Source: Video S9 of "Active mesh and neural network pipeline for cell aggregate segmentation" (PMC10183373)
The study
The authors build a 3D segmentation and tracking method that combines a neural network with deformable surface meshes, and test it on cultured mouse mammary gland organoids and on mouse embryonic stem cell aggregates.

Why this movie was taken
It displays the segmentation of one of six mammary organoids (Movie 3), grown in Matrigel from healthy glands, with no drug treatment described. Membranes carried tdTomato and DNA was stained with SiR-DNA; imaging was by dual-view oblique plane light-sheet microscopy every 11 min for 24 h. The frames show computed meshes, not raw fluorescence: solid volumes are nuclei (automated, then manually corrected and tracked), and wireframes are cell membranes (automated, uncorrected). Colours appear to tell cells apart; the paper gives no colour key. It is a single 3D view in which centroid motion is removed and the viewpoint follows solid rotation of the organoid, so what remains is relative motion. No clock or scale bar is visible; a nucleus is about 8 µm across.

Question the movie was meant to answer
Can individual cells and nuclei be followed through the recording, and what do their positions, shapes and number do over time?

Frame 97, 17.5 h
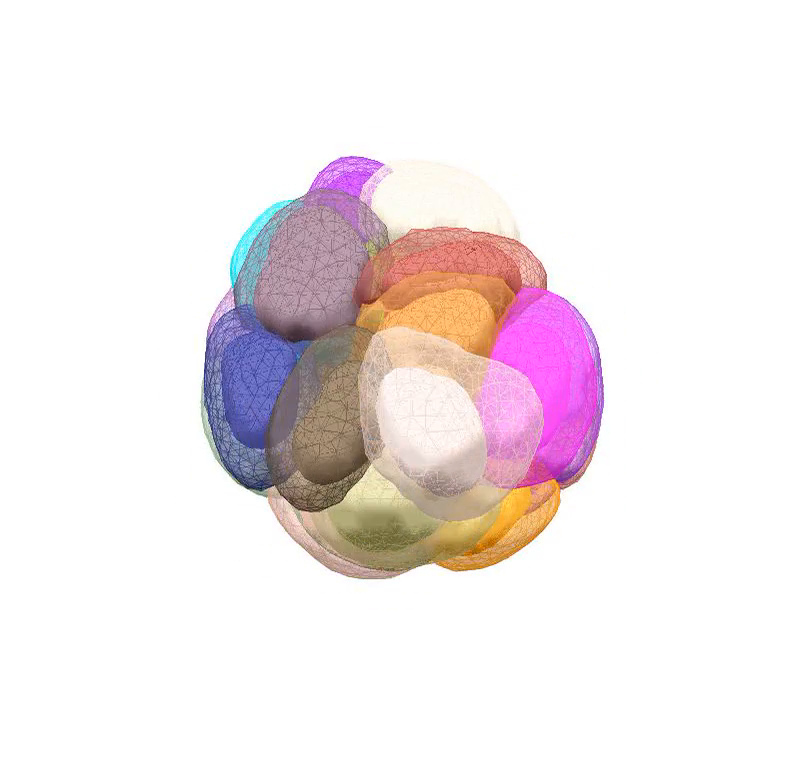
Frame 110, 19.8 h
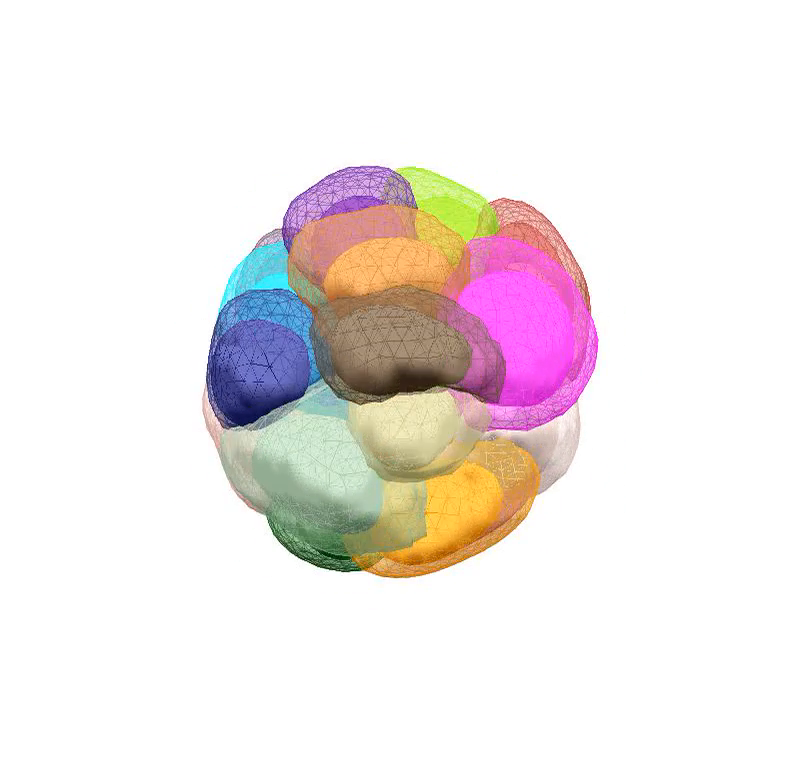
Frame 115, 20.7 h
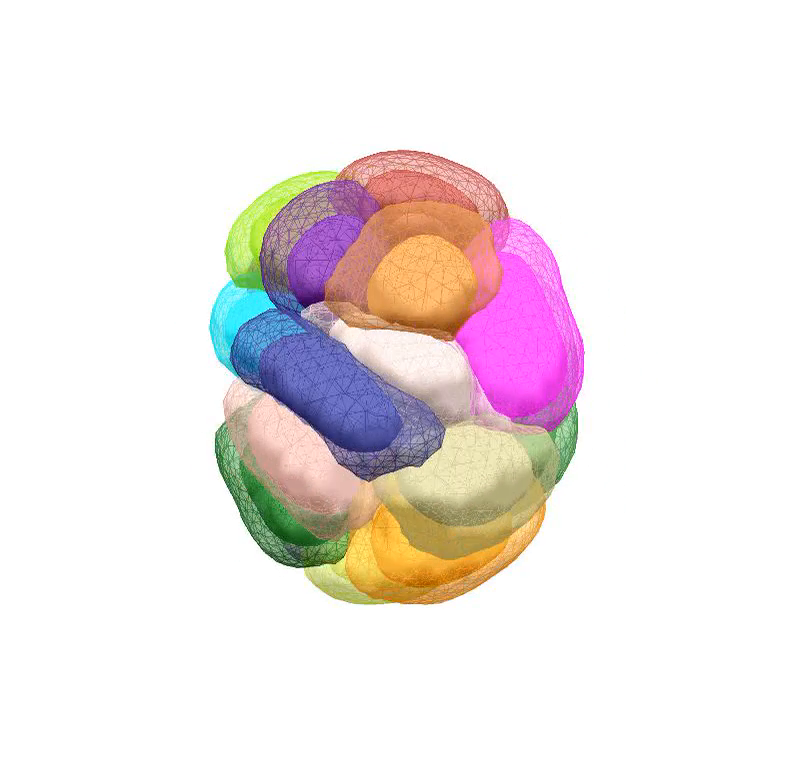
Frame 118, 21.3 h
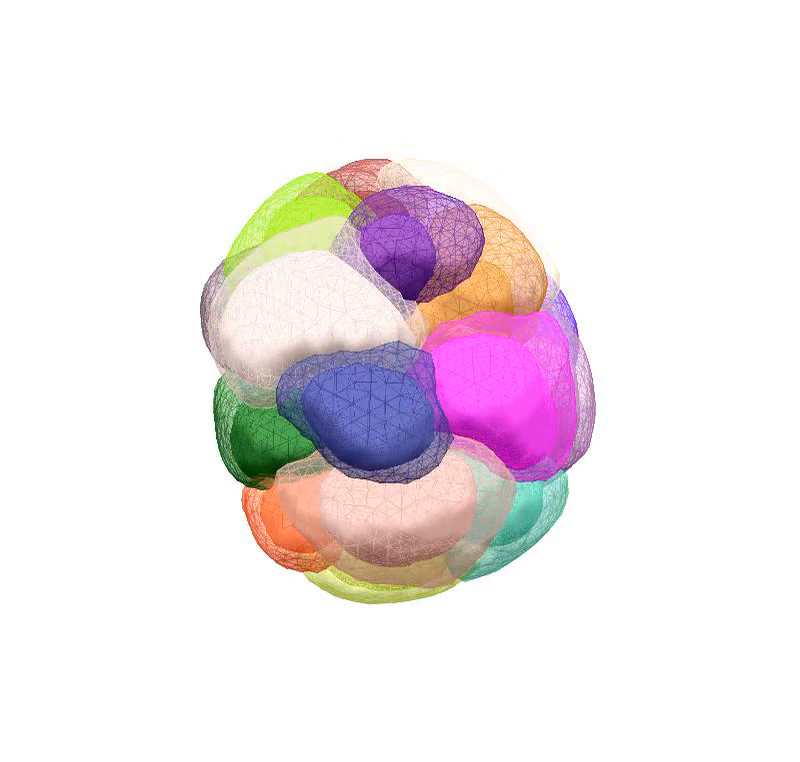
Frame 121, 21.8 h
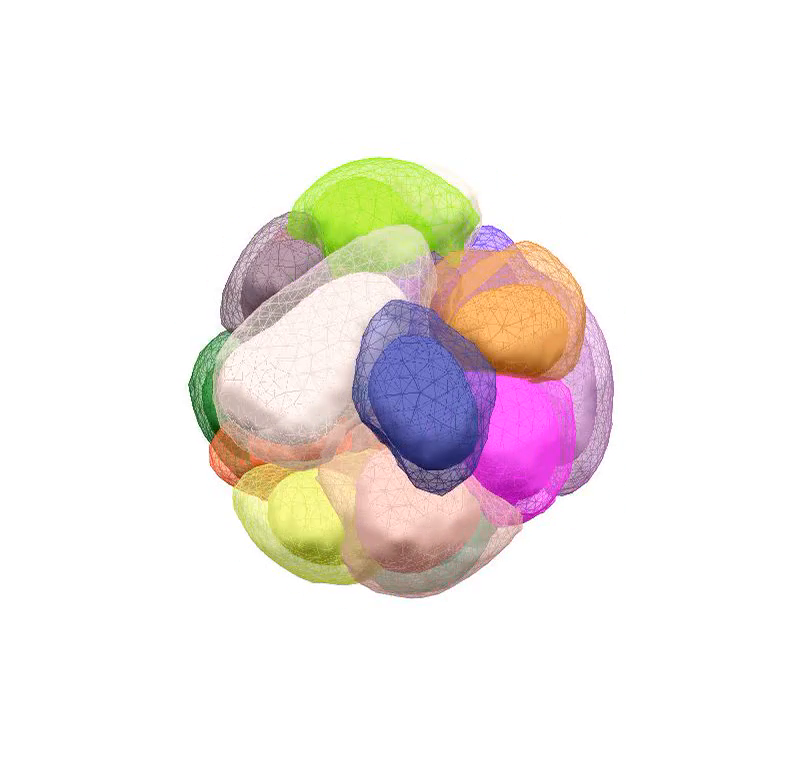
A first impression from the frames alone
One lineage gathers most of the identity anomalies: possible binucleation or merged sisters. Frames: one lineage shows an abrupt nuclear shrinkage and a new neighbour at 17.5 h, adoption of its probable sister's label at 20.2 h, one of the largest nuclei in view at 21.1 to 21.8 h, a new adjacent cell with a smaller nucleus left behind at 22.5 h, a dumbbell nucleus at 23.1 h, a one-frame split at 23.3 h and one long waisted nucleus from 23.5 h. Established: two mammalian divisions about 5 h apart are very unlikely. Inference: the 17.5 h and 22.5 h events are therefore hard to accept as successive divisions of one cell. Two sister nuclei merged in segmentation, failed cytokinesis giving a binucleate cell, or repeated squeezing could link the series. The link between the 20.2 h cell and the later broad cell rests on label continuity.

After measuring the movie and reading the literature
Dumbbell nucleus is probably a computer tracing error
After one ordinary-looking division, a dumbbell-shaped nucleus that becomes two and then one again within half an hour is most likely two neighbouring nuclei outlined as one by the software, not a single cell with two nuclei.

Raw DNA and membrane images were not available, so no test here shows directly how many nuclei a cell contained. What follows concerns rendered outlines.

The series begins with what looks like an ordinary division. At frame 96 one brown nucleus sits in an enlarged membrane; at 97 two nuclei flank its old place in both viewpoints, and the published count rises by one. The daughters then become separated by other cells.

Four anomalies follow. Only one can be read plainly. At 128 a white nucleus is waisted; at 129 there are two meshes, white and orange; at 130 one long orange mesh. Projected area is similar throughout, 12,756, then 11,224 summed, then 10,718 px, and the count rises for one frame only. Two touching nuclei outlined as one, briefly separated, fit this well. One other organoid shows the same thing: in S5 two distinct nuclei become one waisted mesh at frame 127 and two again at 128. No such event was seen in S6, frames 106-133, or in the part of S2 viewed. That is one of three other organoids.

The remaining three anomalies are ambiguous, and some measurements oppose a simple merge. At 112 the brown cell's place takes the sister's colour and the count falls, yet the earlier sister-coloured nucleus is still present and no bridge is visible. At 116 the white nucleus looks twice as long, but the count does not fall then, and part of the change may be uncovering. At 125 a mint nucleus appears while white hardly shrinks and blue does; elsewhere one nucleus vanishes and its neighbour enlarges without a waist. The flat count argues against a second division, but merging and relabelling cannot be told apart.

The source paper supplies possible mechanisms: identity passed by bounding-box overlap, and hand splitting of meshes that contain several nuclei. Its count curve shows the late decline without discussing it. Poorer curation late in the movie is my inference. An automatic search for vanishing nuclei missed known cases and is not used.

Brief false merges were already reported as the main error in light-sheet movies of mammary acini (PMC7373425). Binucleation by failed cytokinesis is known in late-pregnant gland (PMC4844753); it is not excluded here but nothing requires it. The first reader's merged-outline option is supported for frames 128-130; merged sisters, a single lineage and binucleation are not shown.

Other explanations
(a) Binucleation by failed cytokinesis, about 5%. For: two touching nuclei in one cell could also be outlined intermittently as one; known in late-pregnant gland (PMC4844753). Against: after 17.5 h the daughters have separate membrane meshes with other cells between them; at 129 each lobe has its own membrane mesh. Membrane meshes are seeded from nuclei, so this is weak evidence.
(b) Two divisions about 5 h apart, under 2%. Against: count flat at 124->125.
(c) Label shift or colour reuse without merging: included in the 85% for the 3 ambiguous events and may well be right for 112 and 125. For 125, a shift of labels by one neighbour gave larger residuals after a rotation fit (29 degrees) than kept labels (19-20), but both exceed the anchors (4-16), so neither fits well; the mint area (10,526 px) is close to the earlier blue area (9,661 px), which favours a shift. It does not explain 128-130.
(d) Death or extrusion, about 3%: possible for the count fall at 106-108 (24->22), which I could not link to a visible event; cannot explain one-frame up-and-down changes.
(e) One squeezed nucleus, about 3%: could give a waist at 128, not two separate meshes at 129.

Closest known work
PMC7373425 (passages opened), nearest: mouse mammary acini in light-sheet; most segmentation errors were false merges of two cells, often absent in the previous or next time point. Same error, tissue and kind of imaging; different pipeline. PMC10183373 (source, passages and figures opened): same class of error, corrected by hand. PMC4844753 (passages opened): binucleated alveolar cells by failed cytokinesis from late pregnancy; intact gland, not organoids. PMC8751907 (abstract only): touching nuclei merged or split. What is left as new: nothing biological; only that this particular residual error remains in the published meshes.

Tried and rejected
(1) Automatic count of front-facing nuclei vanishing in one frame: S3 3 late detections, of 2 nuclei (mint counted twice, orange), in 67 nucleus-steps against 1 in 108 early; S5 2 early, 0 late; S6 only to frame 94 (0 in 75); S2 not reached in time. It missed both known losses (thistle in S3 124, brick in S5 126), so it counts neither for nor against. (2) Rotation fit at 124->125: inconclusive. (3) Colour segmentation could not show a bridge between the white bodies at 112-114. (4) My first reading, that the 125 mint cell split from white while thistle and sandy merged, is withdrawn: areas and shape do not support it over relabelling. (5) Searches for binucleation in mammary organoids found nothing closer.

